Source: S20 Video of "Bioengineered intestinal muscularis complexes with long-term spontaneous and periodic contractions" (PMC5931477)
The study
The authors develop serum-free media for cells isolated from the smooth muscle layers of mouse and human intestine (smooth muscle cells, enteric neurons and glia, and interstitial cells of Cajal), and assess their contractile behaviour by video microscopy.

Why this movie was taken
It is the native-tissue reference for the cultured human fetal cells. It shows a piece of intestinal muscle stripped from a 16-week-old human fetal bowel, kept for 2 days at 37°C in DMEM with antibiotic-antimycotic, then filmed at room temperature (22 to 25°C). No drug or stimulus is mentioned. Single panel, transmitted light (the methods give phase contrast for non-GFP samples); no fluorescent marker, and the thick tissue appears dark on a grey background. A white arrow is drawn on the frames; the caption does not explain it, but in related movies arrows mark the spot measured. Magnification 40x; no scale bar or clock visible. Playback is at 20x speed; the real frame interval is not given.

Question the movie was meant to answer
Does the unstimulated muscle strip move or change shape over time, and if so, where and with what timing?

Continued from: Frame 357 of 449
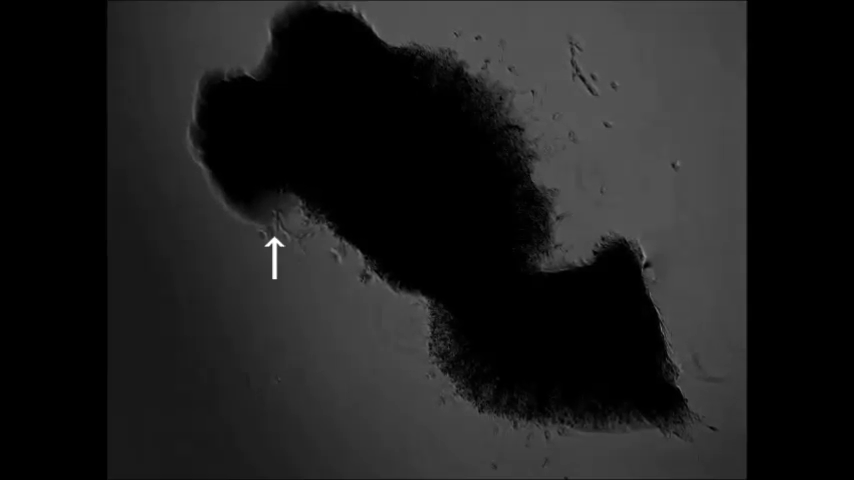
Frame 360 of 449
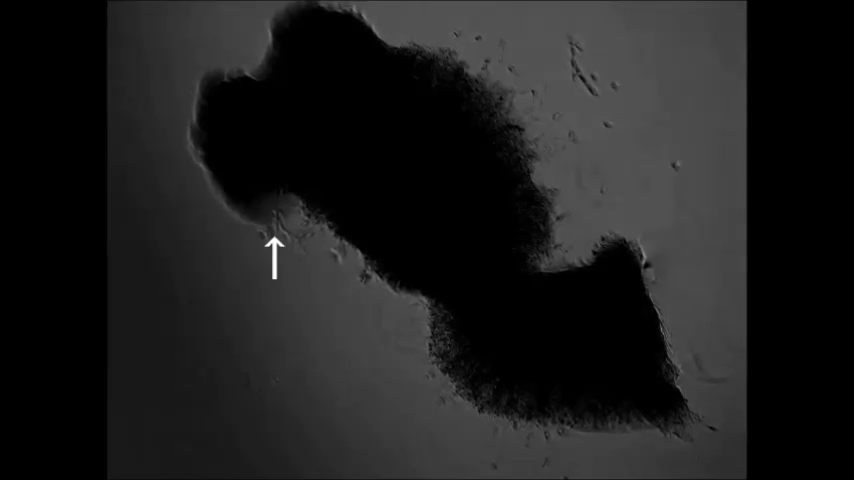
The muscle holds the drawn-back position it reached by frame 357, and the lobe neither retracts further nor swings out again over these three frames. Its rim keeps its distance from the main body, and the strands at the arrow keep their spacing and attachments. The torn flanks and far end are also quiet.

At an ordinary video rate this covers only 2 to 3 seconds. If bundles shortened to pull the lobe in, myosin could still be phosphorylated and holding tension, since calcium removal and dephosphorylation are probably slow at room temperature. If the lobe instead fell back because bundles relaxed, it would simply be resting here. The hold fits both, and is too short to show whether the inward movement has ended or only paused.

A loose particle in the medium below the strip keeps drifting while the lobe stays still, so flow remains a poor explanation for its movement. An ICC rhythm would need further cycles.

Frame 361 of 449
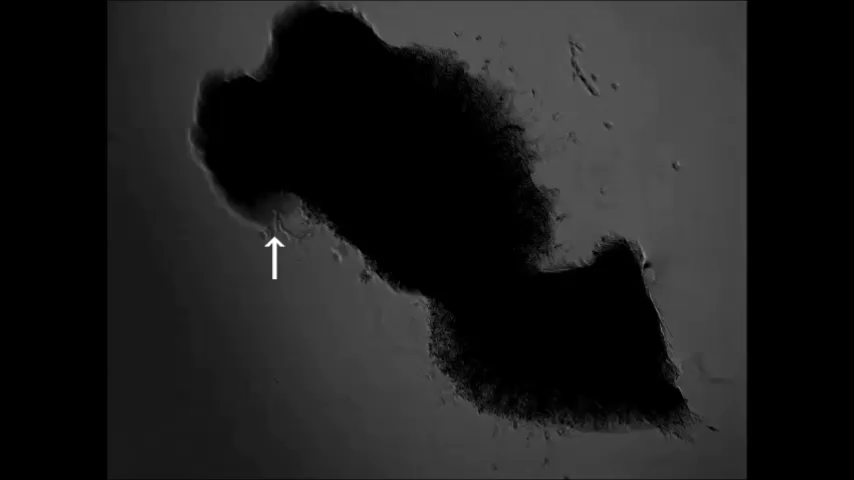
The muscle keeps its drawn-back position, and the lobe neither shortens further nor relaxes outward measurably over this single step. Its rim and the side facing the notch stay where they were at frame 360, although the whole image refreshes here and fine texture sharpens. That the position survives the refresh supports the return at frame 357 as real tissue movement.

The strands at the arrow become clearer without moving, and a thin one now appears to curve across the notch toward the torn flank. Its bent course suggests that it is slack, so it is probably loose fibre or matrix carrying little force. The pull on the lobe more likely comes from bundles inside the opaque tissue, which this view cannot show.

At an ordinary video rate this adds about a second, too little to separate cross-bridges still holding tension from muscle that has relaxed, or to test for an ICC rhythm.

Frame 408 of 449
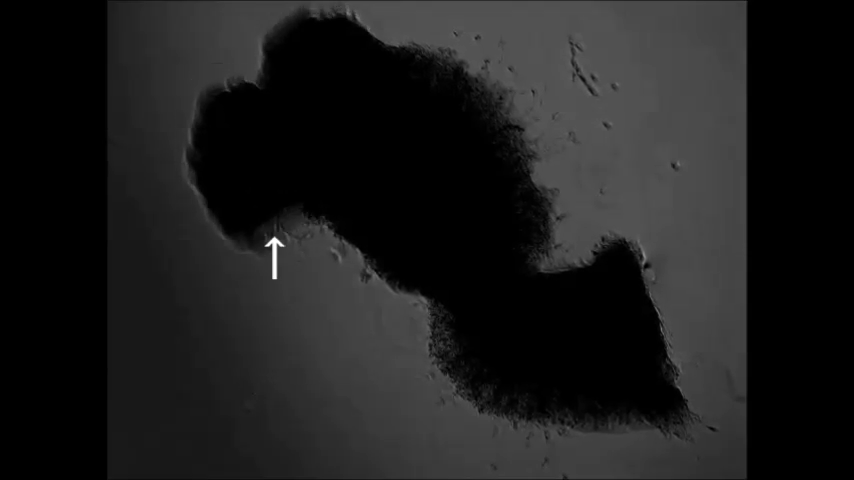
The muscle now makes its largest and fastest movement, most likely a phasic contraction. First the lobe undoes its drawn-back position, swinging outward from soon after frame 361 until about frame 400, as muscle relaxing after a weak contraction would. Then, from frame 405, the lobe's lower tip pushes out past the notch, and by frames 407 to 408 the whole lobed end, including its upper shoulder, bends toward the notch. Its margin sweeps over part of the fibrous area at the arrow, hiding some strands. The torn flanks, far end and free fragments stay put, so neither drift nor a shift of the dish explains it.

At an ordinary video rate, the outward swing takes roughly 25 seconds and the bend so far only about 2. Calcium entry probably triggered bundles on the notch side to shorten together through coupled smooth muscle, flexing the end more than shortening the strip. The sudden onset fits this better than staged loss of tone or slow uncurling; release of an adhesion remains possible. ICC may have triggered it, but the earlier in-and-out movements were much smaller and irregularly spaced, so no regular pacemaker rhythm is shown. Relaxation back would strengthen the case for contraction.

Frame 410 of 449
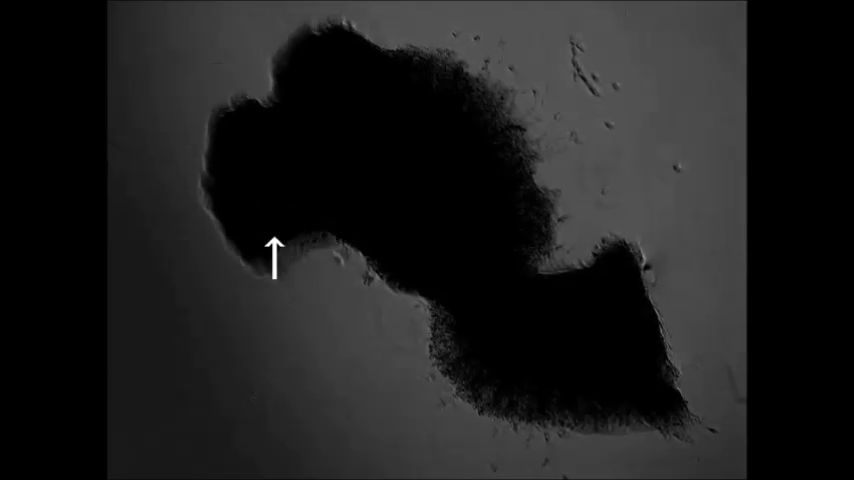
The muscle is still contracting, and the lobed end bends toward the notch at about its highest speed so far, without relaxing. In two frames its upper corner travels nearly 4 percent of the strip's length. The lobe's rim, tip and upper shoulder all move together, and opaque tissue now covers most of the fibrous area at the arrow. The inner margin of the notch moves too, so the bending includes the lobe's base. The nearer part of the upper flank and the far end have only begun to stir, and a few loose fragments beside the upper flank shift slightly, perhaps carried by displaced fluid.

At an ordinary video rate this takes only about 1.3 seconds, far faster than the earlier creeping. The recruitment of the whole end at speed suggests that calcium entry and cross-bridge cycling are coordinated across electrically coupled bundles, probably through gap junctions. An adhesion giving way now seems less likely, though stored tension could still add to the movement. Relaxation, and any ICC rhythm, remain to be seen.

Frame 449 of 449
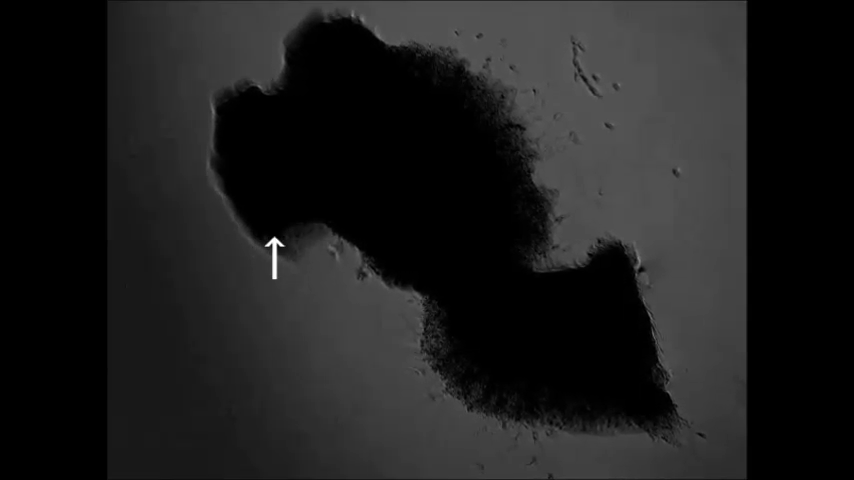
The muscle completes the main part of a phasic contraction and begins to relax, and it does so from one end to the other. The lobe bends furthest toward the notch by about frames 414 to 416. The far end, which had barely stirred at frame 410, mostly draws toward the lobe after frame 413 and is closest around frames 425 to 428. The strip is shortest near frame 420, by roughly 9 to 15 percent depending on the part of the lobe measured. Most loose fragments shift much less, so the strip is truly shortening, and my reading at frame 408 of mainly local flexing now looks too narrow.

The lobe's upper edge is already swinging back while the far end is still pulling in. A far end simply dragged by the lobe should have turned back with it, so the delay of about 7 to 9 seconds, at an ordinary video rate, better fits activity spreading through coupled smooth muscle, though a slow passive stretch is not excluded.

Both ends then move slowly apart, recovering about half the shortening by the last frame. Relaxation that is slower than the contraction fits calcium removal and myosin dephosphorylation in cooled muscle, with elastic recoil helping. This reversal argues strongly against a released adhesion and shows that the unstimulated strip is still contractile after two days ex vivo. ICC may have triggered it, but one strong contraction cannot establish a rhythm.

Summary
In gut muscle, calcium entry activates myosin light-chain kinase and smooth muscle shortens. Electrical coupling coordinates the cells, and interstitial cells of Cajal (ICC) can set a rhythm that neurons modify. None of these steps is visible here; only the mechanical result is. If this movie plays at 30 frames per second, as its companion movie at the same 20x speed does, each frame is about 0.67 seconds and the movie 5 minutes.

For the first 4.5 minutes the strip slowly lengthens by about 2 to 3 percent, mainly at its lobed end. On this trend the lobe makes small in-and-out movements, drawn in around frames 45 to 68, 112, 205 to 213, 285 and 363, and probably 171. Each is around one percent of the strip's length or less. The last is the clearest, and the lobe swings out again before frame 400.

At frame 405 the lobe bends sharply toward the notch, and the far end follows. The strip is shortest near frame 420, by roughly 9 to 15 percent, and recovers about half of that by 449. This is most likely one phasic, calcium-driven contraction.

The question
Yes, the unstimulated strip moves and changes shape. The strong contraction starts at the lobed end (405), bends it over the fibrous area at the arrow, peaks there by 414 to 416, and peaks at the far end around 425 to 428. The bend takes about 7 seconds, the whole shortening about 10 to 15, and relaxation is slower. The arrowed area is swept over by the lobe and need not be where force arises.

Timing is only partly answered. One strong contraction follows 4.5 minutes of small swings at the lobe, about 25 to 55 seconds apart and irregular. They occur while the far end stays still and while a loose particle drifts steadily one way, so drift and flow explain them poorly; weak local contractions are likely but unproven. One strong event gives no frequency. In the companion movie, the cultured human fetal cells contract regularly, about every 18 seconds, so this strip does not show the same regular rhythm.

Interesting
1. The strip lengthens slowly before the contraction. It could be relaxing from a contraction before filming began, which would imply strong contractions minutes apart. Confidence is low, because uncurling could add to the trend. Longer filming, with nifedipine to block L-type channels, would test whether slow lengthening follows each contraction and whether the small swings need calcium entry.

2. The far end peaks about 7 to 9 seconds after the lobe, and still draws in while the lobe's upper edge swings back. I am confident of the delay. Excitation spreading along coupled muscle fits better than simple dragging, with moderate confidence. In embryonic mouse gut, calcium waves in smooth muscle need L-type channels and gap junctions (PMC11458798). Calcium imaging along the strip, with and without a gap-junction blocker, would test this.

3. Strong contractions are rare here. In human fetal small intestine at 37°C, contractions at 13 to 15 weeks persist under tetrodotoxin, whereas at 18 weeks quiet periods appear that tetrodotoxin removes (PMC10170115). This 16-week strip falls near that change, though the studies may count age differently, so cooling, immature ICC or early neural inhibition could all explain the quiet. Confidence in the mechanism is low. Filming at 37°C, then adding tetrodotoxin or an ANO1 blocker, would test temperature, nerves and ICC.

